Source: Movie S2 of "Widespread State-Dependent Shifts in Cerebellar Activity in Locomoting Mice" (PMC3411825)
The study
The authors use two-photon calcium imaging and electrical recording in head-fixed mice, free to rest or move on an air-cushioned spherical treadmill, to examine cerebellar granule cells, interneurons and Purkinje cells across behavioural states.

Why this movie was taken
It pairs Purkinje cell dendrite activity with spontaneous behaviour. Left: 32 dendrites in vermis lobule IV/V (zone A), bulk-loaded with the calcium dye Oregon Green BAPTA-1/AM. Shades of red code ΔF/F (fluorescence change relative to baseline); dendrite-wide calcium transients report complex spikes, driven by climbing fibres. The dark grey shapes are probably the outlines of identified dendrites. Field 64 µm (parasagittal, apparently vertical) by 256 µm (mediolateral), stretched parasagittally for display. Right: the mouse from its right side, infrared camcorder. Purkinje imaging was at 28.4 frames per second; camcorder frame time about 30 ms. The two numbers at lower right are unexplained, probably frame counters; playback speed is not stated.

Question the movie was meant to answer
How does calcium activity in individual dendrites and across the group relate to what the mouse is doing?

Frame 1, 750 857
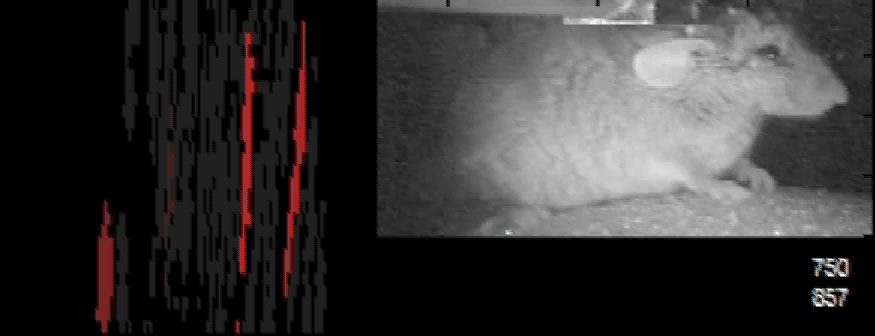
Purkinje cells are the sole output of the cerebellar cortex, and here 32 of their dendrites are sampled in vermis lobule IV/V while the mouse stands on a treadmill ball. Each dendritic tree is a flat parasagittal sheet, so from the brain surface it appears edge-on as a narrow strip (its length exaggerated by the display stretch). In the adult, a single climbing fibre from the inferior olive typically innervates each Purkinje cell. In other work its powerful input triggers a complex spike and opens voltage-gated calcium channels through the tree. Here each outline is painted with one value, so the movie reports how strongly a dendrite responds, not how far calcium spreads within it. Olivary neurons are electrically coupled and project to parasagittal zones, so neighbouring dendrites can fire together; the experiment asks whether that grouping changes with behaviour.

At this moment activity is sparse. Three well-separated dendrites carry clear calcium signals, a fourth is faint, probably a decaying or small transient, and most others are near baseline. This fits known spontaneous climbing-fibre firing of about one per second per cell. Because calcium outlasts the spike, lit dendrites need not have fired simultaneously. The mouse is crouched with its forepaws low, near the ball, apparently at rest, though one frame cannot exclude movement.

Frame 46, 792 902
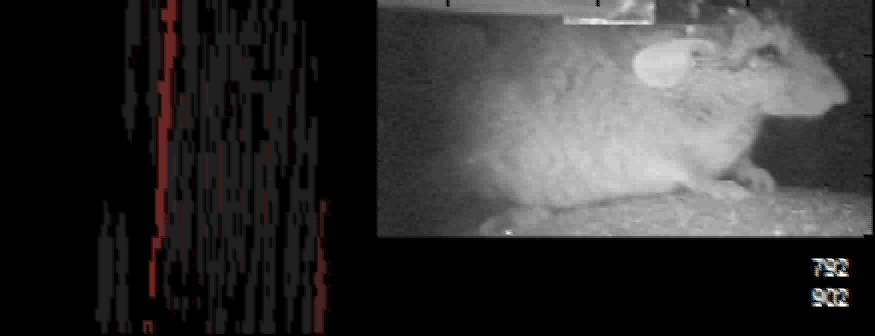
Climbing fibres keep driving Purkinje cells while the mouse rests, and the active set keeps changing: single dendrites and groups light up and fade, never more than about a third of the 32. If the upper counter numbers imaging frames, about 1.5 s has passed. The paws and trunk hold their posture throughout, which supports the earlier reading of rest, so these complex spikes need no overt movement and probably reflect ongoing spontaneous olivary firing.

Some neighbouring dendrites brighten together, including a tight cluster near the middle of the field. A more scattered set of roughly eight to twelve then becomes active at its peak, followed by a run of neighbours from the middle toward one side. Adjacent pairs fit shared or electrically coupled olivary input, though signal overlap between strips could contribute. Many signals disappear within about a quarter second, as pumps and buffers probably clear the calcium, and a dendrite at one edge goes dark and then lights again, suggesting another complex spike. For the last quarter second nearly the whole group has been silent, apart from one edge dendrite that lights and fades. Now one other dendrite, far from it, carries a moderate transient.

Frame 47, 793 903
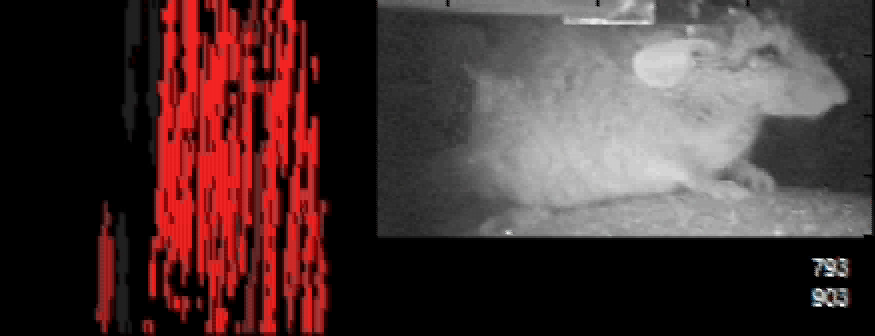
The inferior olive has now driven nearly the whole Purkinje cell group at once. Between two consecutive frames, about 35 ms apart if the counter numbers imaging frames, most of the 32 dendrites go from baseline to strong calcium signals. Such a fast rise fits near-synchronous complex spikes, far beyond the earlier pairs and small clusters. It also breaks a quarter-second of near-silence, so few cells were still carrying calcium from earlier spikes. Probably many olivary neurons received a shared excitatory input, with gap junctions tightening their timing. The moderately active dendrite from the last frame brightens again, suggesting a fresh complex spike.

Three dendrites toward one edge stay dark and one within the group is weak, so recruitment is incomplete. That argues against a uniform brightness artefact, though brain motion could contribute.

The head and forepaws have not visibly moved. A patch of the rump outline looks altered, but it is blocky and may be a video-compression artefact, so no movement is yet established alongside the volley.

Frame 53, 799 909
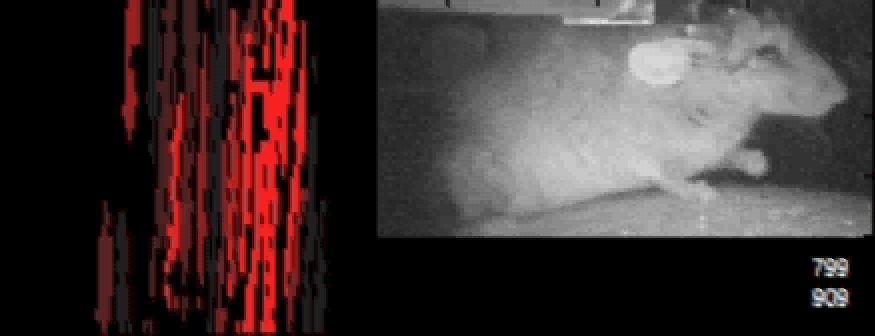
The mouse starts to move, and the olive follows its first volley with a second, more local one. The forepaws and head first shift in the frame after the group-wide event, and within about 0.1 s one forepaw lifts off the ball; it then reaches forward as the rump and trunk shift. The synchronous complex spikes therefore preceded the visible paw lift, but by so little, with two separately clocked recordings, that they may accompany movement onset or a startle rather than trigger it.

Two of the edge dendrites noted as dark did join, one to two frames late, so recruitment was staggered rather than simply incomplete; another stayed silent. Most of the group then dims as calcium is cleared. Dendrites toward one mediolateral side partly decay, then brighten strongly again about 0.14 s after the first event, while middle ones return to baseline. This rebound implies fresh climbing-fibre input to neighbouring cells, perhaps timed by olivary subthreshold oscillations or driven by sensory feedback. A few dendrites on the other side also rebrighten briefly.

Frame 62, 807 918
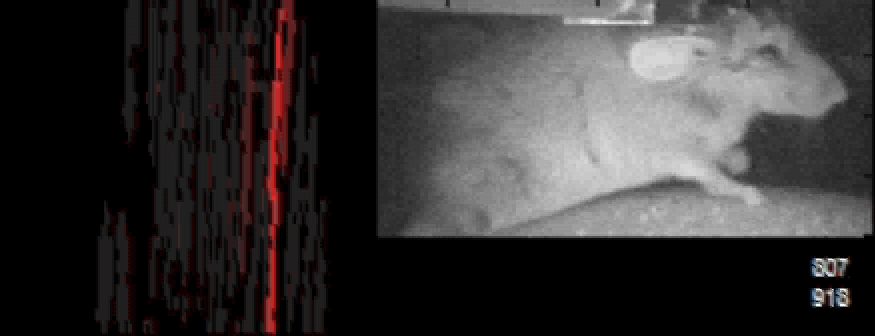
The mouse is now stepping, while climbing-fibre drive to the group fragments and fades. Over about 0.28 s, the far forepaw lands ahead, the near one swings past it and plants, and the far paw lifts again. This alternation, with the trunk lengthening behind the fixed head, looks like the start of locomotion and makes an isolated startle twitch less likely.

The Purkinje cells no longer fire as one population. Dendrites on the rebounding side dim, then several brighten again in different frames, as does a smaller group across the field. These staggered rises imply separate complex spikes rather than one shared decay. Activity then narrows to one strongly lit dendrite, itself dimming, with a few faint ones; its longer signal probably reflects repeated spikes or slower calcium clearance.

Because stepping continues as most cells return to baseline, the synchronous volley tracks movement onset better than ongoing movement, at least in this single bout. Olivary refractoriness or inhibition from the cerebellar nuclei could contribute to the quieting.

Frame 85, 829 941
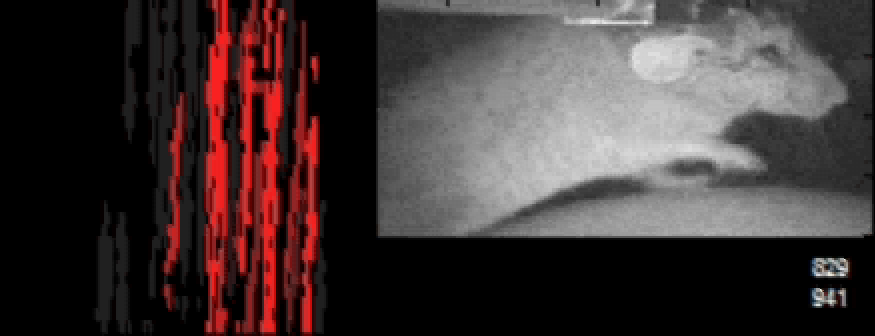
The olive is recruiting a regional group of Purkinje cells again, now while the mouse is already walking. Over about 0.8 s the forepaws keep alternating, and their strides lengthen: the near forelimb sweeps far back under the trunk as the far one reaches ahead, then swings forward again. This confirms locomotion.

Climbing-fibre activity first stays sparse, including one isolated transient at the far edge. Neighbouring dendrites on the opposite side, probably the one that rebounded earlier, then brighten in overlapping, staggered turns. Within the last 0.14 s or so, several dendrites nearer the middle go from baseline to strong signals, so about half of the group is lit while most of the other side stays dark. That split suggests locally shared olivary input rather than a global arousal signal or motion artefact.

This qualifies the previous note: coordinated firing is not confined to movement onset. Limb feedback or stride-related commands could drive it, but one bout cannot establish step locking.

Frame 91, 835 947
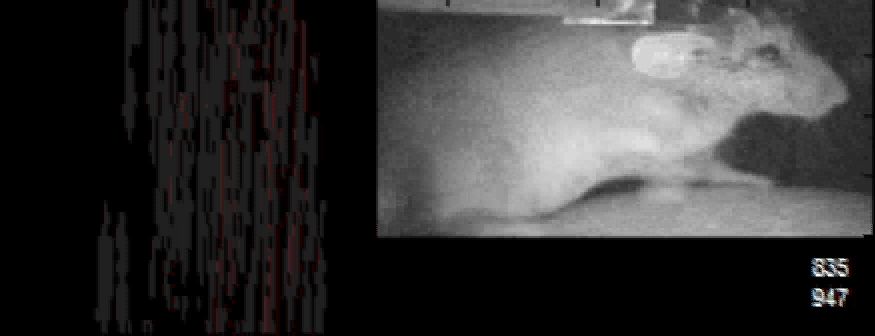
The climbing-fibre burst ends without spreading, and the regional group of Purkinje cells returns to baseline within about 0.2 s while the mouse keeps walking. The isolated dendrite and several cluster members fade first, as pumps and buffers probably clear calcium. The opposite side recruits no new cells.

The decline is uneven. One dendrite within the cluster and one at its outer edge dim, then partly rebrighten, perhaps from single extra complex spikes, though these changes are small enough for noise or brain movement to contribute. Their final drop to near baseline within one frame is faster than dye-reported calcium usually decays, so a movement-related focus shift or display threshold may exaggerate it.

Meanwhile the near forelimb bears weight as the far one swings forward, and a hindlimb seems to advance beneath the trunk. Another step thus proceeds without a new regional volley, which weakens any strict one-volley-per-step relationship.

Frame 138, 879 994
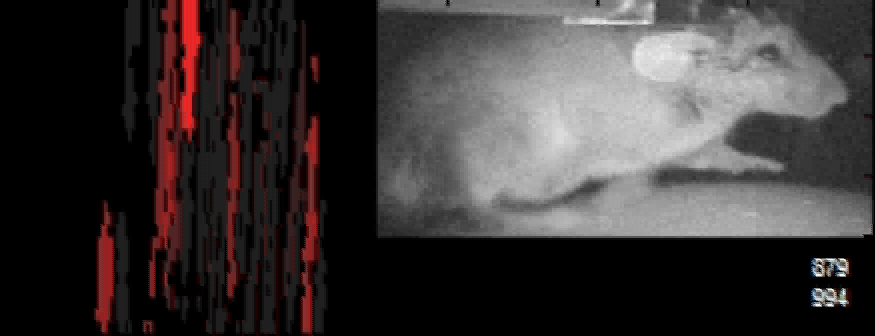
The olive keeps recruiting Purkinje cells in shifting local groups as the mouse walks through about another 1.5 s. Scattered dendrites light first. After a short lull, much of one mediolateral side then jumps to strong signals within one frame, with a few cells elsewhere, so that nearly half the group is lit. About 0.18 s later the middle dendrites flare together as that side fades, and about 0.18 s after that many middle cells and their neighbours light again. After a near-quiet spell, a few separated dendrites, mainly central, fire strongly, and now a different dendrite dominates, one that was also active at the start and so has probably fired again. This handover implies separate climbing-fibre volleys among neighbouring cells, perhaps from olivary subgroups coupled by gap junctions, rather than one group-wide command or uniform tissue motion.

The forepaws keep exchanging support and swing, yet similar reaching postures coincide with different active dendrites. That further weakens a fixed link to limb position, though varying sensory feedback could still contribute. Nothing here matches the near-complete volley around movement onset, but coordinated activity clearly recurs during sustained walking.

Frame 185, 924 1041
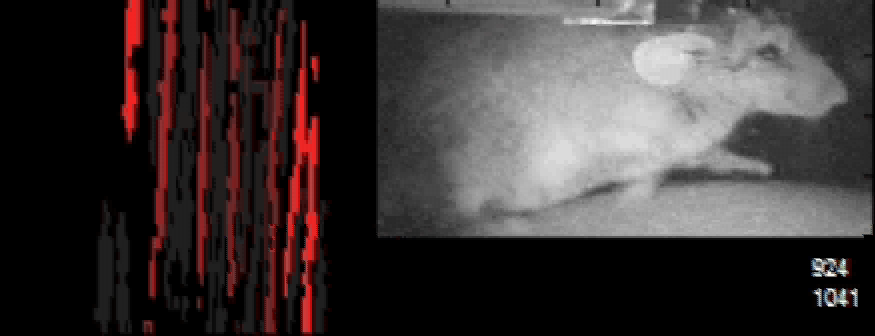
The olive now recruits Purkinje cells in smaller, more dispersed sets while the mouse keeps walking, alternating with tight local groups over about 1.6 s. A cluster of adjacent central dendrites lights first, then two dendrites with silent cells between them, then a scattered set across the field. About 0.28 s later nearly everything is at baseline except a few cells toward one side. Activity then rebuilds until roughly a quarter to a third of the group is lit, strongest near opposite edges.

Mixed brightness suggests staggered complex spikes, the dimmer signals probably being older or smaller. One edge dendrite lights, goes dark and lights again about 0.5 s later, so it received at least two climbing-fibre inputs. Its pairing with distant cells qualifies the local-group picture: shared excitatory input to the olive, or chance overlap, may contribute alongside coupling.

The far forelimb reaches forward again, much as it did at the start, yet different dendrites dominate, again arguing against a fixed limb-position code.

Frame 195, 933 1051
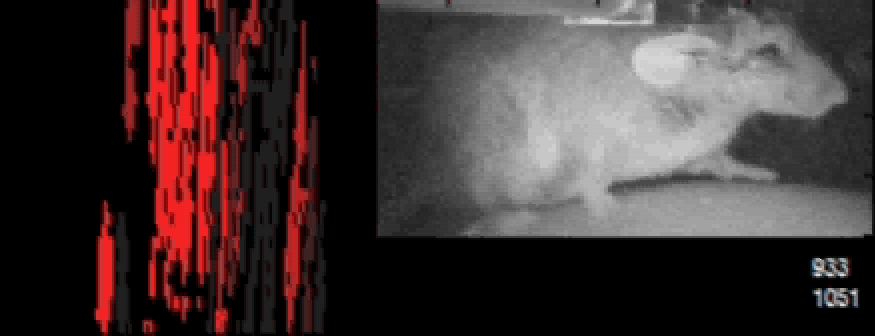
The olive now drives two large Purkinje cell volleys on opposite sides of the field, about 0.18 s apart, while the mouse keeps walking. The scattered activity first contracts toward one mediolateral side, then many dendrites from the middle to that edge brighten together. Within about 0.1 s they dim as calcium is cleared. An adjacent pair on the other side lights next; two frames later most of that side is strongly lit, including an edge dendrite. Most middle cells of the first volley stay dark, but at least one beside the boundary lights strongly a second time.

Together the volleys reach most of the group, but in sequence, unlike the synchronous event around movement onset. This suggests separately timed olivary subgroups, each tightened by coupling. Recent firing may have left some of the first subgroup refractory, but the cell that fired in both volleys shows that 0.18 s is not too short to recover; in awake mice, complex spikes can recur after as little as about 50 ms [PMC6538185].

The near forepaw swings forward and plants around the first volley, and the far one lifts and reaches around the second. The forelimbs thus complete roughly one stride in 0.32 s. Phase-related input is possible, but earlier steps lacked this pattern.

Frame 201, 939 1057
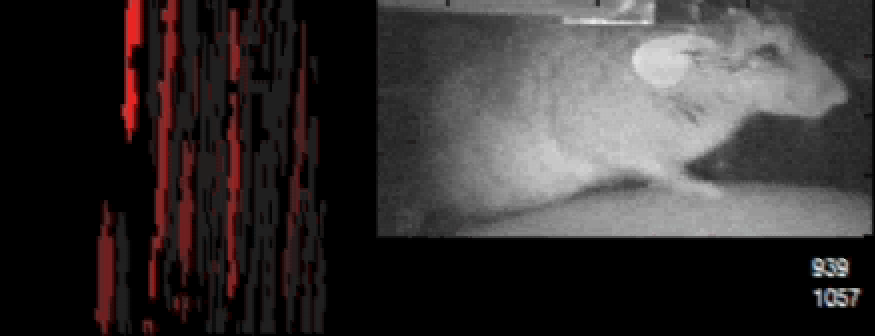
The second Purkinje cell volley dies away over about 0.2 s without recruiting the other side, while the near forelimb completes a swing. Most of the volley's dendrites stay strongly lit for one more frame, then fade in steps over the next four, about the pace expected as pumps and buffers clear calcium after a complex spike. A short edge dendrite decays to baseline, then lights strongly in a single frame while most neighbours are dark. It has almost certainly received a fresh climbing-fibre input of its own, so the olive is back to driving single cells. One dendrite near the middle drops and partly recovers, but within frame-to-frame flicker, so a new spike there is uncertain.

The near forepaw lifts from under the trunk, reaches ahead and plants within about 0.18 s. The previous swing of this limb accompanied the first volley, yet those cells now stay mostly dark. That weakens a fixed swing-phase trigger, and after roughly 0.3 s refractoriness alone is a less likely reason for their silence.

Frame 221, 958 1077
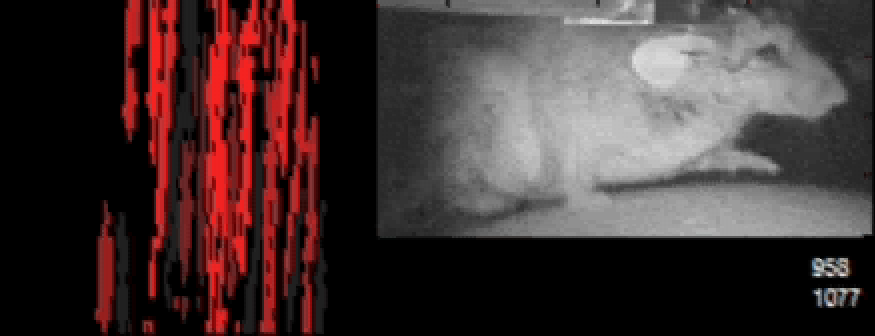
The olive swings from near-silence to its broadest Purkinje cell volley since movement onset, within about 0.3 s of uninterrupted walking. Fading signals first give way to fresh firing in two adjacent dendrites near one edge; then almost the whole group sits at baseline. A lone middle dendrite fires and fades. Its neighbours and a few cells toward that edge follow, cells on the opposite side join about 0.07 s later, and after another 0.07 s most of the group is lit across both sides. A few strips stay dark and brightness varies, so recruitment is incomplete and built in steps over about 0.14 s, unlike the single-frame jump around movement onset. It comes closer to the earlier sequential volleys, run together with little gap.

Shared excitation probably reached several olivary subgroups at slightly different times, with coupling tightening each one; recovery from a common quiet period may have helped. A similar stride posture, near forelimb swept back and far paw reaching, accompanied only a few active cells about 0.55 s earlier, so limb position alone does not explain it. Earlier notes tied near-group-wide firing to movement onset; it is not confined to that moment.

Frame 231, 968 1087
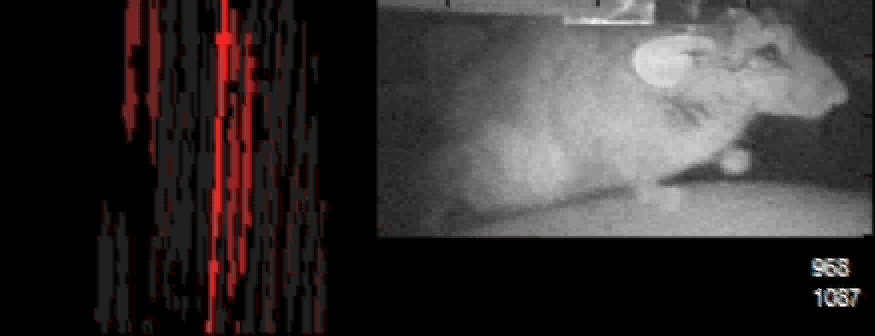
The olive follows its group-wide Purkinje cell volley with a smaller, local one, while the mouse keeps walking. Dendrites on one side begin clearing calcium first; several from the middle toward the other side stay strong or brighten over the next 0.1 s, so the broad volley had a late-firing flank. About 0.18-0.25 s after its peak, adjacent middle dendrites that had dimmed brighten again and join into a compact cluster, while most others fall to baseline. This implies fresh climbing-fibre input, not slow decay. The cluster then shrinks to one strong dendrite with fading neighbours, as two dendrites near the opposite edge rebrighten moderately.

A broad volley followed by a local rebound also occurred at movement onset, after about 0.14 s. Olivary neurons in other preparations show post-spike rebound and subthreshold oscillations, which could favour this, but two cases cannot show a rhythm. Meanwhile the near forepaw swings forward and plants, then the far one lifts; limb feedback remains possible.

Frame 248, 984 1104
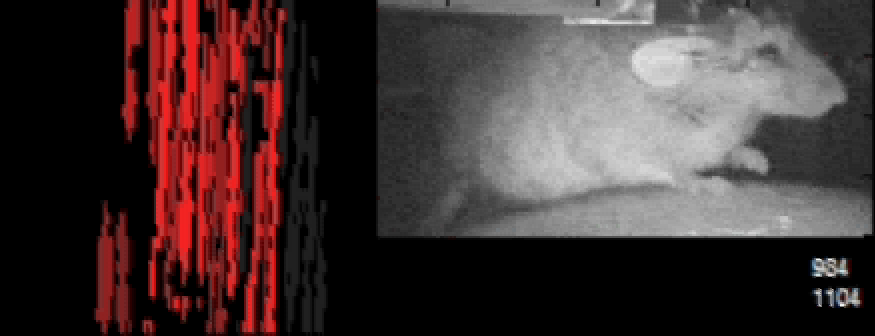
The olive falls almost silent and then drives another broad Purkinje cell volley, as the mouse's gait appears to shorten. The rebounding cluster clears its calcium over about 0.2 s; apart from a strong, brief transient in one dendrite beyond it, the group then settles at baseline. Two separated dendrites light first, including the one that dominated earlier, so it has received fresh climbing-fibre input. Within another 0.1 s roughly three-quarters of the group is lit, while a block of neighbours at one mediolateral edge stays dark. That sharp boundary suggests an olivary subgroup missed the shared drive and argues against tissue motion.

Near-silence also preceded the previous broad volley and the one around movement onset, which would fit many olivary neurons recovering excitability together. Other lulls in this bout ended with only small groups firing, however, so quiet alone does not predict a volley.

After one long stride, the trunk rounds up and both forepaws stay ahead of the chest, making smaller exchanges. The mouse may be slowing, so the volley could relate to a gait change, but continued stepping is not excluded.

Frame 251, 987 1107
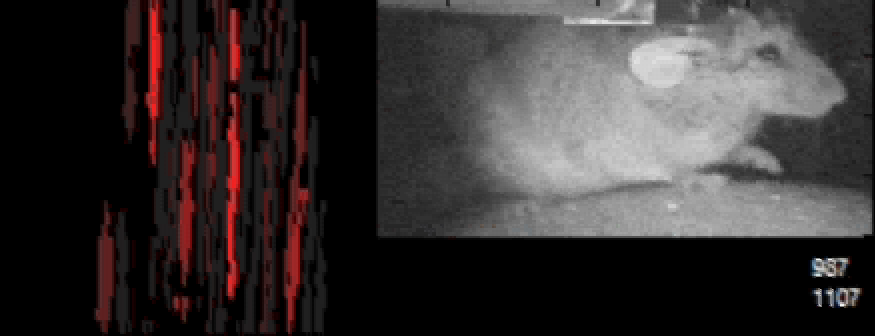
The Purkinje cell volley collapses within about 0.1 s, as climbing-fibre drive ends for most of the group and dendrites clear their calcium. Cells in the middle and beside the dark block dim first, while those on the opposite side stay strong for one more frame before most fade sharply. That one-frame drop looks faster than dye-reported calcium usually decays, so movement or display scaling may exaggerate it.

Two well-separated dendrites remain bright. One was only moderate at the volley's height and then brightened, so it probably fired late; the other stayed strong throughout, which could mean extra spikes or slow clearance.

At least one dendrite in the dark block now brightens over two frames as its neighbours fade. This softens the earlier sharp boundary: some of those cells received delayed olivary input rather than none.

The raised forepaw extends farther forward while the other stays on the ball, and the rump contour shifts. The mouse is still moving, so the volley's end does not mark a stop.

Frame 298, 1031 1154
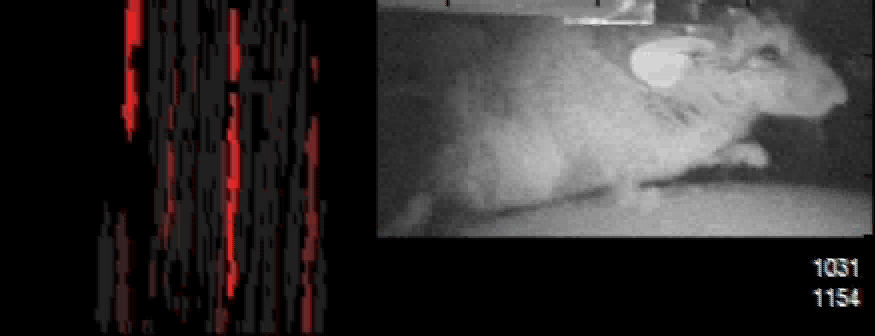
The olive keeps regrouping Purkinje cells over about 1.5 s of walking, and the slowing suspected earlier was at most brief. Within about 0.07 s, and some 0.15 s after the last volley peaked, a compact group at one edge fires strongly while the rest falls nearly dark. This is the block that largely missed that volley, which suggests an olivary subgroup with its own timing rather than an unresponsive one. Separated dendrites across the field then light in one frame, nearly half the group with silent cells between them, and some of those silent middle cells fire about 0.1 s later. After these signals mostly clear, smaller groups build into a volley that fills the middle and opposite side, well over half of the group, leaving the first edge group almost dark. Only a narrow strip of signal, probably one or two adjacent dendrites, remains about 0.25 s later. Now a few distant dendrites are active, including the middle one that outlasted the earlier volley. It has fired in several of these events and has again received fresh climbing-fibre input.

The trunk lengthens and the forepaws make full exchanges again. Similar far-paw reaches accompany both the large volley and the present sparse pattern, again weakening a fixed limb-position trigger.

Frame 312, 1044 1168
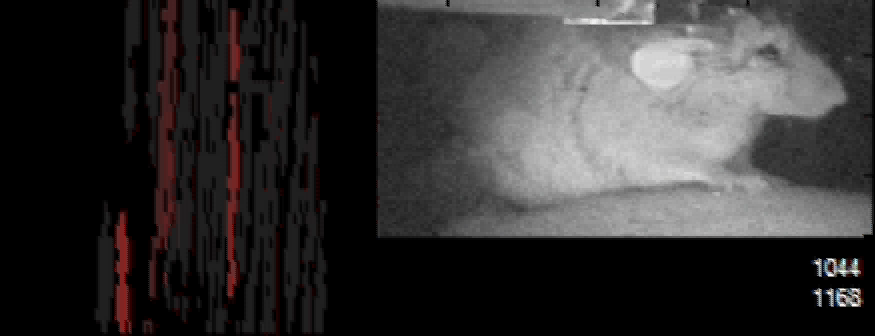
The olive drops back to driving individual Purkinje cells and close neighbours as the mouse completes a step and appears to slow or stop. Early in this roughly 0.46 s, dendrites toward one edge brighten strongly and a neighbour joins the active middle dendrite, while the distant signals fade. Nearly everything then clears to baseline. One dendrite on that side lights briefly, goes dim, and lights strongly again about 0.15 s later in the same frame as a short edge dendrite, so both have received fresh climbing-fibre input; the edge cell had been dark for about a third of a second. Their joint return could reflect shared olivary timing, but one pair may be chance. Now both are fading, and the middle dendrite starts to brighten, about 0.4 s after its previous signal.

The near forelimb swings forward and plants, the far paw makes a small adjustment, and both forepaws end side by side as the trunk rounds up. If this is a halt, it comes without the group-wide volley seen around movement onset, though a brief pause within walking remains possible.

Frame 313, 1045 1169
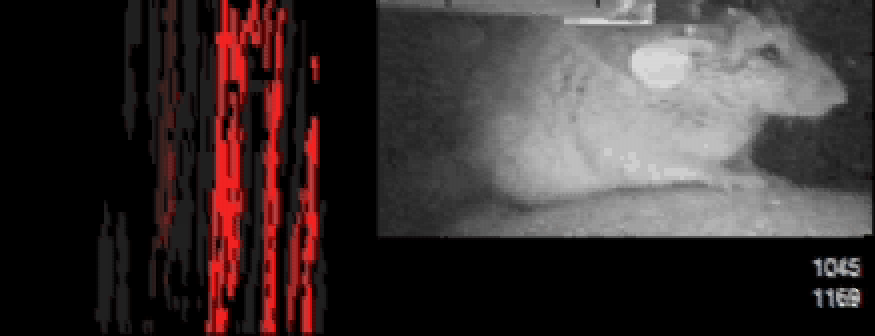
The olive fires a new volley into separated Purkinje cell clusters within one imaging frame, about 35 ms, while the mouse holds its apparent pause. The middle dendrite rises from moderate to strong along with close neighbours, and a narrow group farther over and one or two dendrites near that edge jump from baseline. Silent strips remain between them, and the opposite side stays mostly dark. So rapid and patchy a rise suggests near-synchronous complex spikes in selected cells, probably through shared olivary input tightened by coupling, and fits poorly with uniform brain motion.

On the quiet side, the dendrite that lit just before stays dim and the short edge dendrite returns to baseline, two frames after both fired. These cells are not drawn into the volley, so their olivary inputs kept a different timing.

The forepaws stay planted side by side and only the flank and rump contour shifts slightly. The volley thus needs no visible step; it could accompany a postural adjustment or precede renewed movement.

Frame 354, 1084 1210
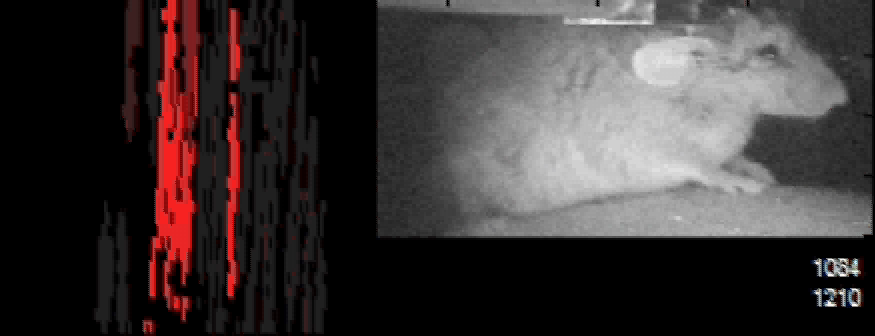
The olive keeps handing activity between Purkinje cell subgroups over about 1.4 s, while the mouse alternates pauses with one vigorous stride. Within about 0.2 s of the patchy volley the far forepaw is raised ahead, while most of the recruited dendrites have cleared their calcium and others nearby carry moderate signals. The forepaws then draw together with the trunk rounded and stay nearly still for about 0.4 s, and the group falls nearly silent apart from a few cells. As the far forepaw lifts again, dendrites from the middle toward one side fire together within two or three frames, with a few cells elsewhere, until nearly half of the group is lit. The stride follows: the body stretches with a hindlimb far back, and about 0.15-0.2 s after that volley short edge dendrites and cells on the opposite side are strongly lit around a silent middle. A regional volley thus accompanies this restart, less complete than the one at the first movement onset.

The forepaws settle side by side again and the group quietens. Now a compact cluster between the middle and one edge jumps to strong signals in one frame, with one separate dendrite, while the opposite side is dark. Several of these cells were moderate 0.2 s earlier and had dimmed, so they have received fresh climbing-fibre input. This again suits separately timed olivary subgroups, and no step accompanies it.

